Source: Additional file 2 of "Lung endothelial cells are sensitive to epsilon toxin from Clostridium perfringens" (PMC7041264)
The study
The authors apply epsilon toxin (Etx), a protein made by the bacterium Clostridium perfringens, to cultured cells. They examine how a mouse lung endothelial cell line (1G11) responds and compare it with MDCK, a canine kidney epithelial cell line widely used to study this toxin.

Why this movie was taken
It is the MDCK recording with active toxin, one of a set of live recordings of MDCK or 1G11 cells given either Etx or its inactive precursor (pEtx) as the control. Cells grown to confluence in a chambered coverslip were incubated with propidium iodide for 5 min, then exposed to 50 nM Etx at 37 °C. Single panel, confocal microscope: grey is differential interference contrast, showing cell shape; red is propidium iodide, a nucleic acid dye used to detect the nuclei of dead cells. The methods state one image every 77 s for 120 min; the printed clock (yellow) runs from 0 to about 1 h 58 min over 91 frames. Scale bar 20 µm.

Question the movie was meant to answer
Do the shape and propidium iodide staining of MDCK cells change during exposure to Etx, and if so, when and in how many cells?

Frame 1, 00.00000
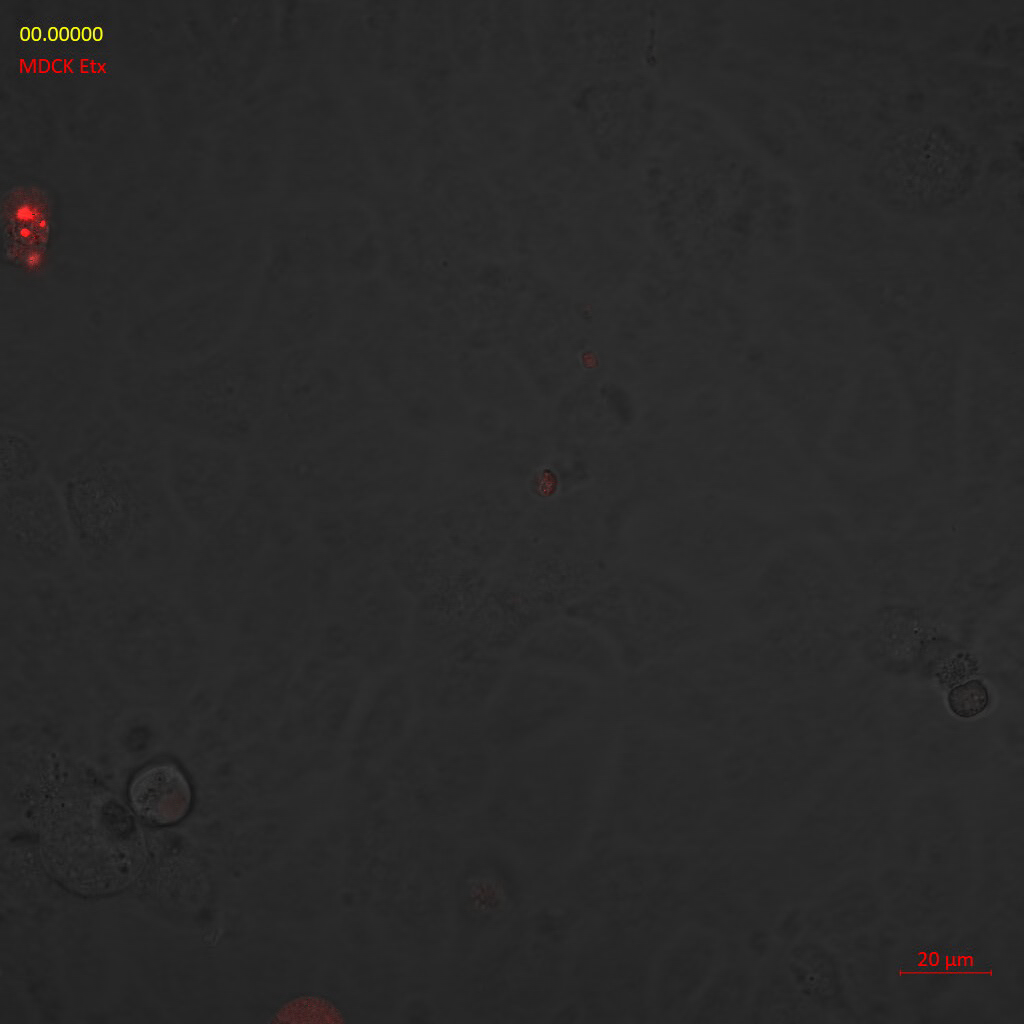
MDCK cells form a sealed kidney epithelium, each joined to its neighbours by junctions and relying on its plasma membrane to keep ion gradients, volume and shape. Etx attacks that membrane: in other work, the active toxin binds susceptible cells, assembles into heptamers in cholesterol-rich domains and opens pores that let K+ out and Na+, Cl- and Ca2+ in, followed by swelling, blebbing and ATP loss. Propidium iodide tests the outcome, because intact membranes exclude it and it fluoresces strongly only once bound to nucleic acid, so a stained nucleus marks a cell that has lost its barrier. Shape change without staining would suggest injury preceding that loss.

At time zero the monolayer is essentially intact. Most cells lie flat and tightly apposed, with faint borders, little relief and unstained nuclei, so their membranes still hold. The few propidium-positive objects are a fragmented, clumped body at one edge, a round stained profile at another, some small particles, and a weak signal in a rounded cell sitting on or beside the sheet. These are probably cells and debris that died before the toxin could act, the usual shedding of a confluent culture. They set the background against which new staining must be counted.

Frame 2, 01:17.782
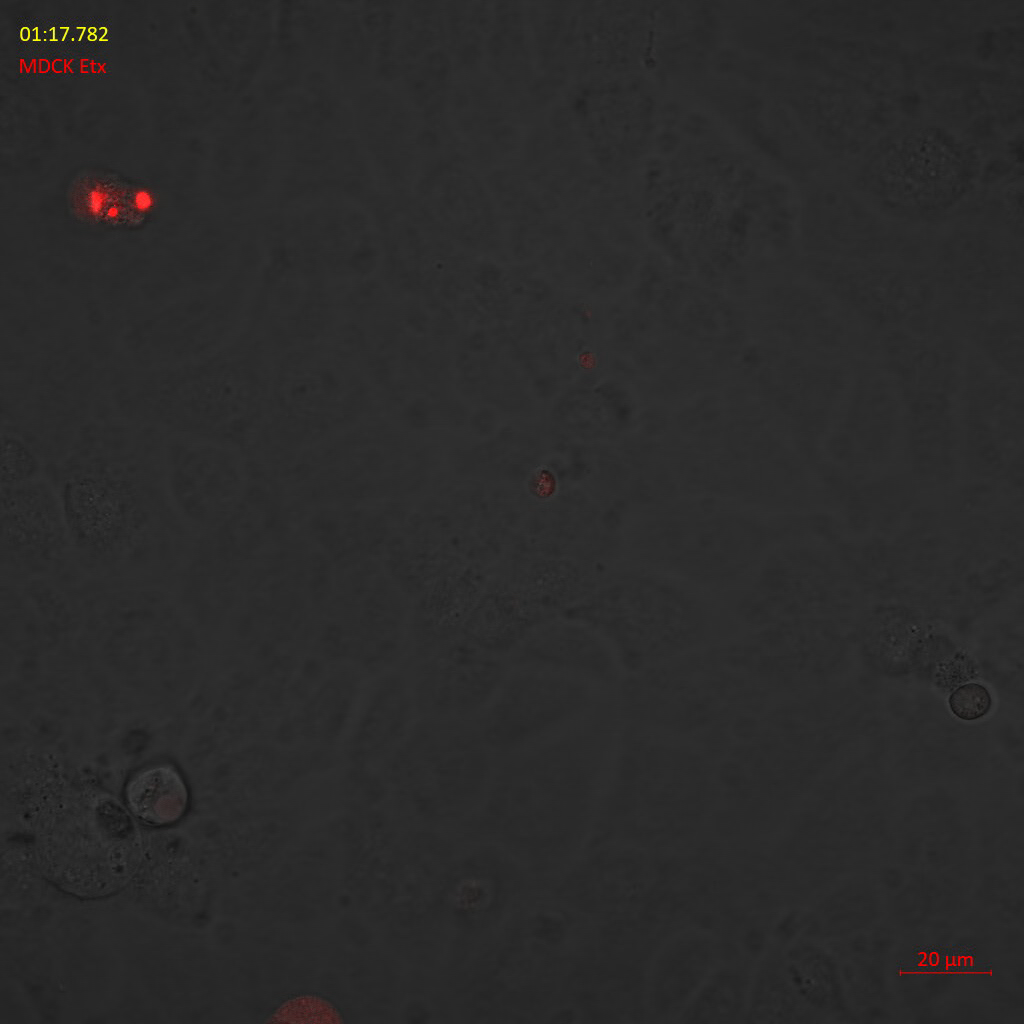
The epithelium keeps its barrier through the first 78 s: the attached MDCK cells hold their flat outlines and faint borders, and no nucleus in the sheet has newly taken up propidium iodide. Either too few Etx pores have formed to upset cell volume, or the toxin is still diffusing, binding and assembling; an unchanged sheet cannot tell these apart, and early K+ loss would be invisible here.

The one clear change is that the fragmented, propidium-positive body has moved about a cell's width over the sheet and turned, keeping its bright clumps. It is therefore unattached, a dead cell or its remains probably carried by medium still moving after toxin addition, which supports reading it as death that preceded the toxin. The rounded cell beside the granular one keeps its weak, compact stain without clear brightening, so it too belongs to the background count.

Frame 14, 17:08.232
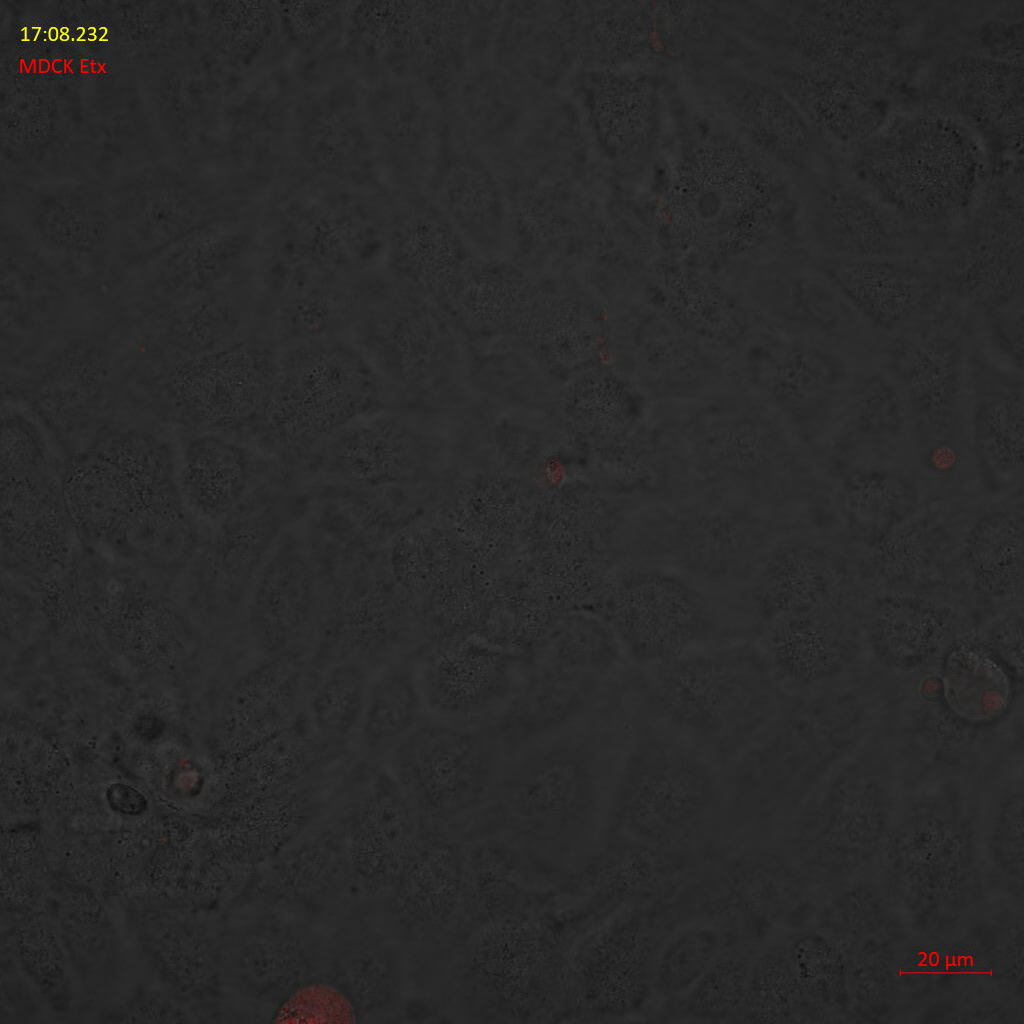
The attached MDCK cells still exclude propidium iodide at 17 min, but the sheet is no longer featureless. From about 9 min, cell after cell shows a granular, rounded body with a sharper outline, and by 17 min this holds across most of the epithelium. Early Etx pores could do this, letting ions and water in so that cells swell and dome before the membrane admits dye. A slow focal drift would also bring cytoplasmic granules into view everywhere, so I take swelling as possible, not shown.

The clearer changes are in loose cells. The weakly stained rounded cell loses its crisp rim after about 12 min, leaving a compact, brighter stained core, probably late breakdown of an already leaky cell. At the opposite edge, a small rounded cell gives way to a larger, pale body with stained spots, perhaps a ballooning membrane. Other stained bodies come and go, so they are drifting debris, not new deaths within the sheet.

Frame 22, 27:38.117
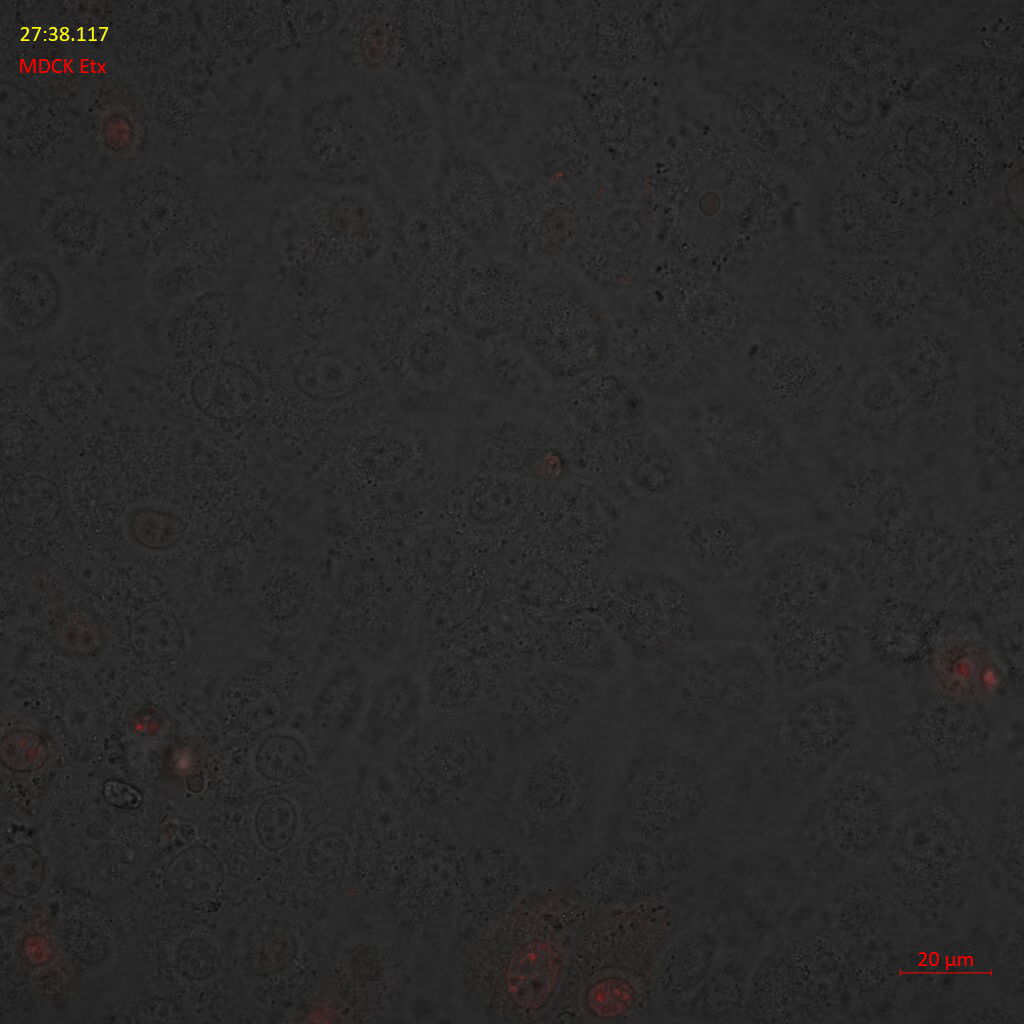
The MDCK epithelium is now losing its barrier cell by cell. Two attached cells at the lower edge first admit a trace of propidium iodide at about 25 min, and by 27:38 about eight nuclei in the sheet are clearly stained and a few more faintly, still a small minority. In those first two cells, dye marks nucleoli and also spreads through the cytoplasm beside the nuclei, probably by binding RNA, so the plasma membrane there has truly become permeable.

Visible change precedes staining, but may not all be injury. From about 21 min, nuclei gain sharp envelopes and distinct nucleoli, first near the loose cells and then widely, while ridges between cells fade. One nucleus is crisp and unstained at 26 min, then weakly stained 78 s later. Ion and water entry through Etx pores could alter the cytoplasm before dye gets in. However, the granular view spreads at nearly the same pace through the whole sheet, and MDCK cells given inactive pEtx pass between the same two views, in the opposite order, without staining. Focal drift alone can therefore look like this, and early swelling stays unproven. Uneven timing of dye entry may reflect differences in receptor or pore number.

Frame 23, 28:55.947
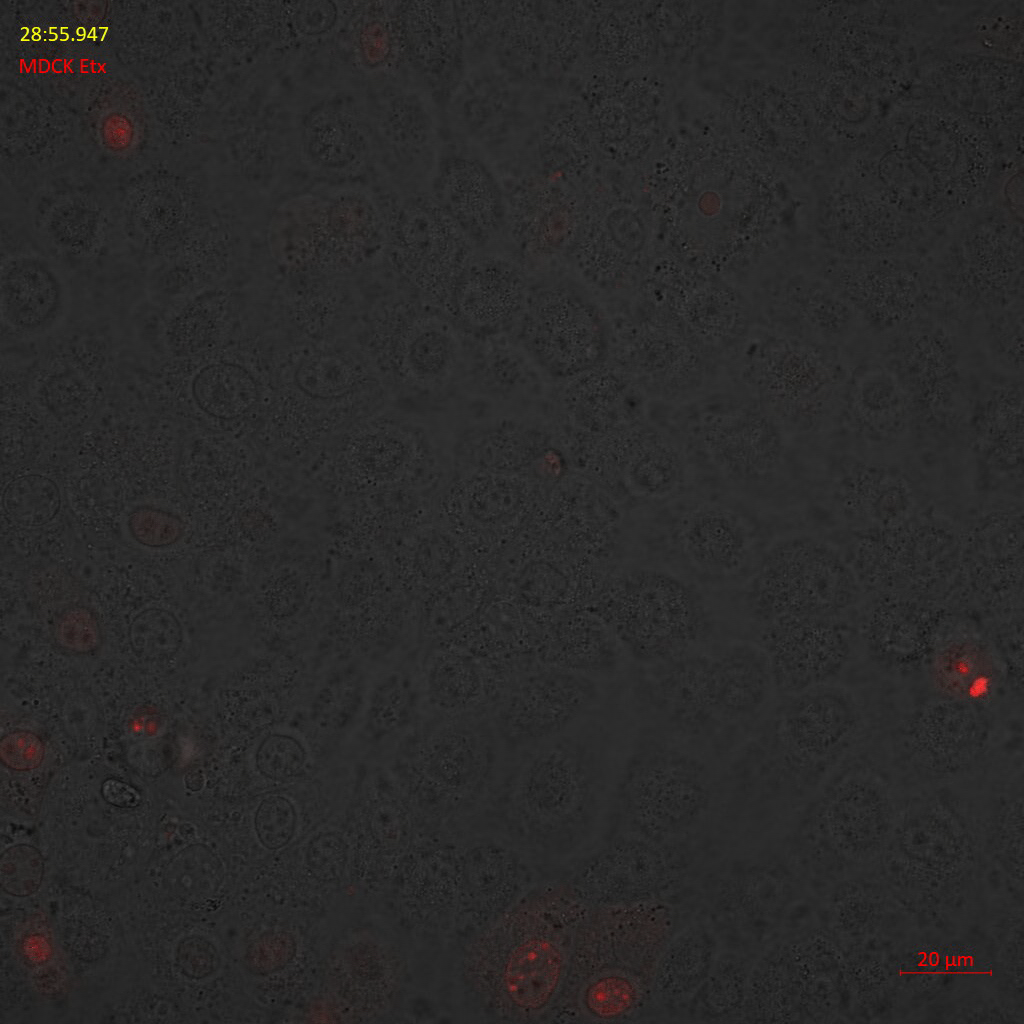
Propidium iodide is entering MDCK cells gradually rather than in one burst. Most of the change in these 78 s is a deepening of stain in nuclei that were already faint. An oval nucleus in the left part of the sheet now shows its nucleoli clearly, and a nucleus beside the small particles near the top and one near the lower edge have also strengthened. A nucleus at the top edge appears newly stained, and one or two cells in the previously unstained right half show a trace, too weak to count yet. Most cells still exclude the dye.

Such slow filling probably reflects a limited leak, either through the Etx pores themselves or a membrane they have weakened, rather than sudden rupture. Many newly stained nuclei stay broad and oval with distinct nucleoli, which fits necrotic permeabilization better than apoptotic condensation. The strong change in the loose body at the right edge is a shift and sharpening of its stained clump in an already leaky body, not a new death.

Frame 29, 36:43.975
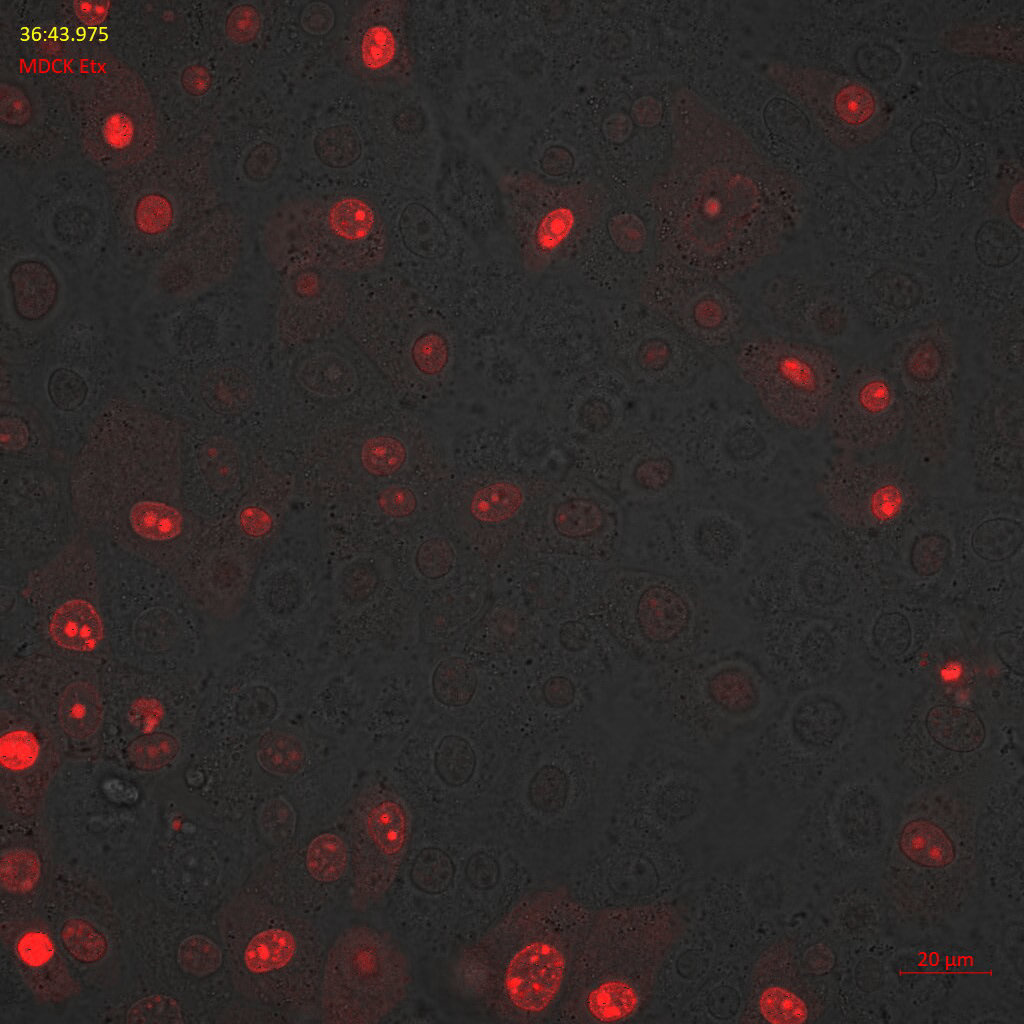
The MDCK epithelium moves from scattered leaks to widespread barrier failure: in under eight minutes, nuclei with at least some propidium iodide rise from about ten to more than fifty, over half of those visible. Cells at the left and lower edges brighten first, while those in the centre and right half join mostly after 31 min, confirming the traces seen there earlier.

Each nucleus fills over several minutes, nucleoli becoming brightest, so the dye supports a sustained leak over sudden rupture. Cytoplasmic stain, probably dye on RNA, now outlines whole cells and stops at borders with darker neighbours. Each membrane therefore seems to fail independently, with little dye passing between cells; differences in toxin binding or pore number could set the timing.

Stained cells remain in place within the sheet, so permeabilization here precedes any detachment. Many unstained nuclei have sharp envelopes and nucleoli, probably marking cells already injured by ion imbalance.

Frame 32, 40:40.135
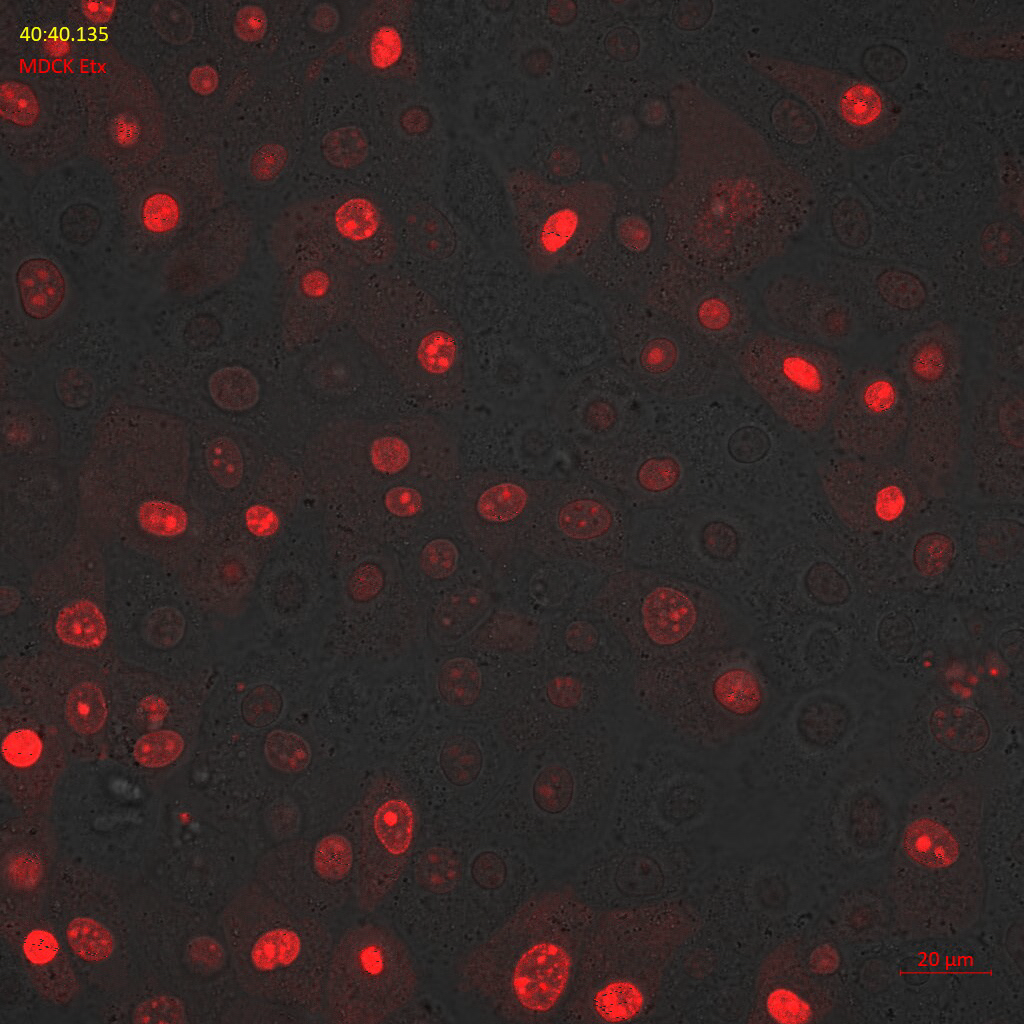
The MDCK epithelium now has few fully sealed cells left. By 40:40 close to ninety nuclei, about four-fifths of those that eventually stain, carry at least some propidium iodide, and only a scattered minority of sharply outlined nuclei still look dark. Several nuclei that were crisp but unstained at 36:44 have since taken up traces of dye.

Dye often shows first in nucleoli, probably because they are rich in RNA, and then fills the nucleoplasm. In some cells further along, nucleoli merge into an even glow. One nucleus near the centre-left and another at the lower edge also become more compact, which could be late chromatin condensation or a change in focal plane. The brightest nuclei look saturated, so their later uptake cannot be judged.

Stained cytoplasm outlines more cells, still stopping at borders with dark neighbours. No cell detaches from the sheet, so barrier loss continues to run ahead of any loss of adhesion.

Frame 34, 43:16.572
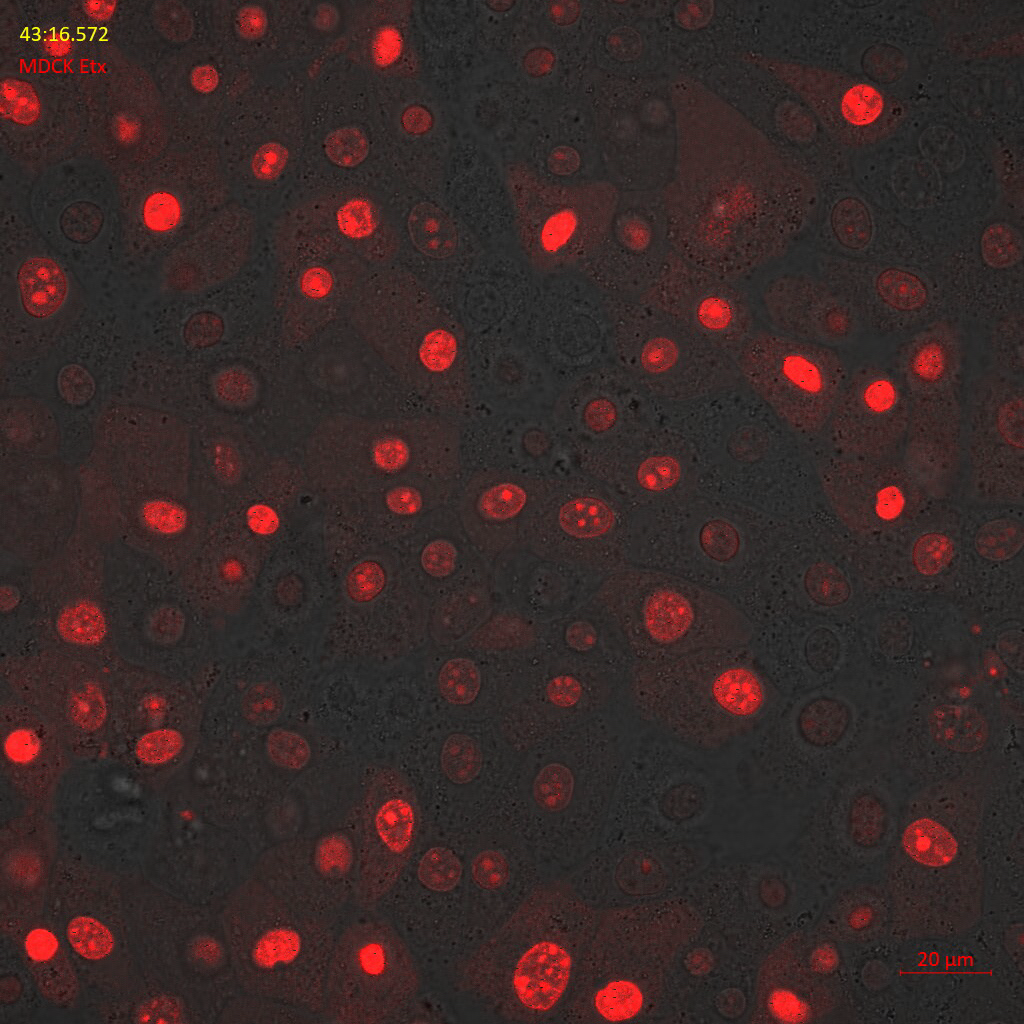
Most of the MDCK cells that still excluded propidium iodide are now leaking, while those already permeable keep filling. Over these 2.6 minutes, several nuclei that were dark or barely stained at 40:40 take up clear dye, including one right of centre and one near the top edge. Perhaps a dozen nuclei still look essentially dark, among them a group at upper centre and a pair left of centre whose cytoplasm is dark too.

Filling remains stepwise. In the central group, nucleoli and nucleoplasm brighten together from one image to the next, and in one bright nucleus the separate nucleoli are nearly lost in an even glow, probably as dye occupies DNA throughout. This again favours a sustained leak. Most nuclei keep their size and oval shape, so there is no general chromatin collapse.

A few nuclei, mainly toward the left, blur or dim while two unstained ones at upper right gain sharp outlines. Cells probably shift height unevenly as they swell, so dimming need not mean dye loss. A pale, blurred body over a stained cell at right may be a bleb, or debris drifting past.

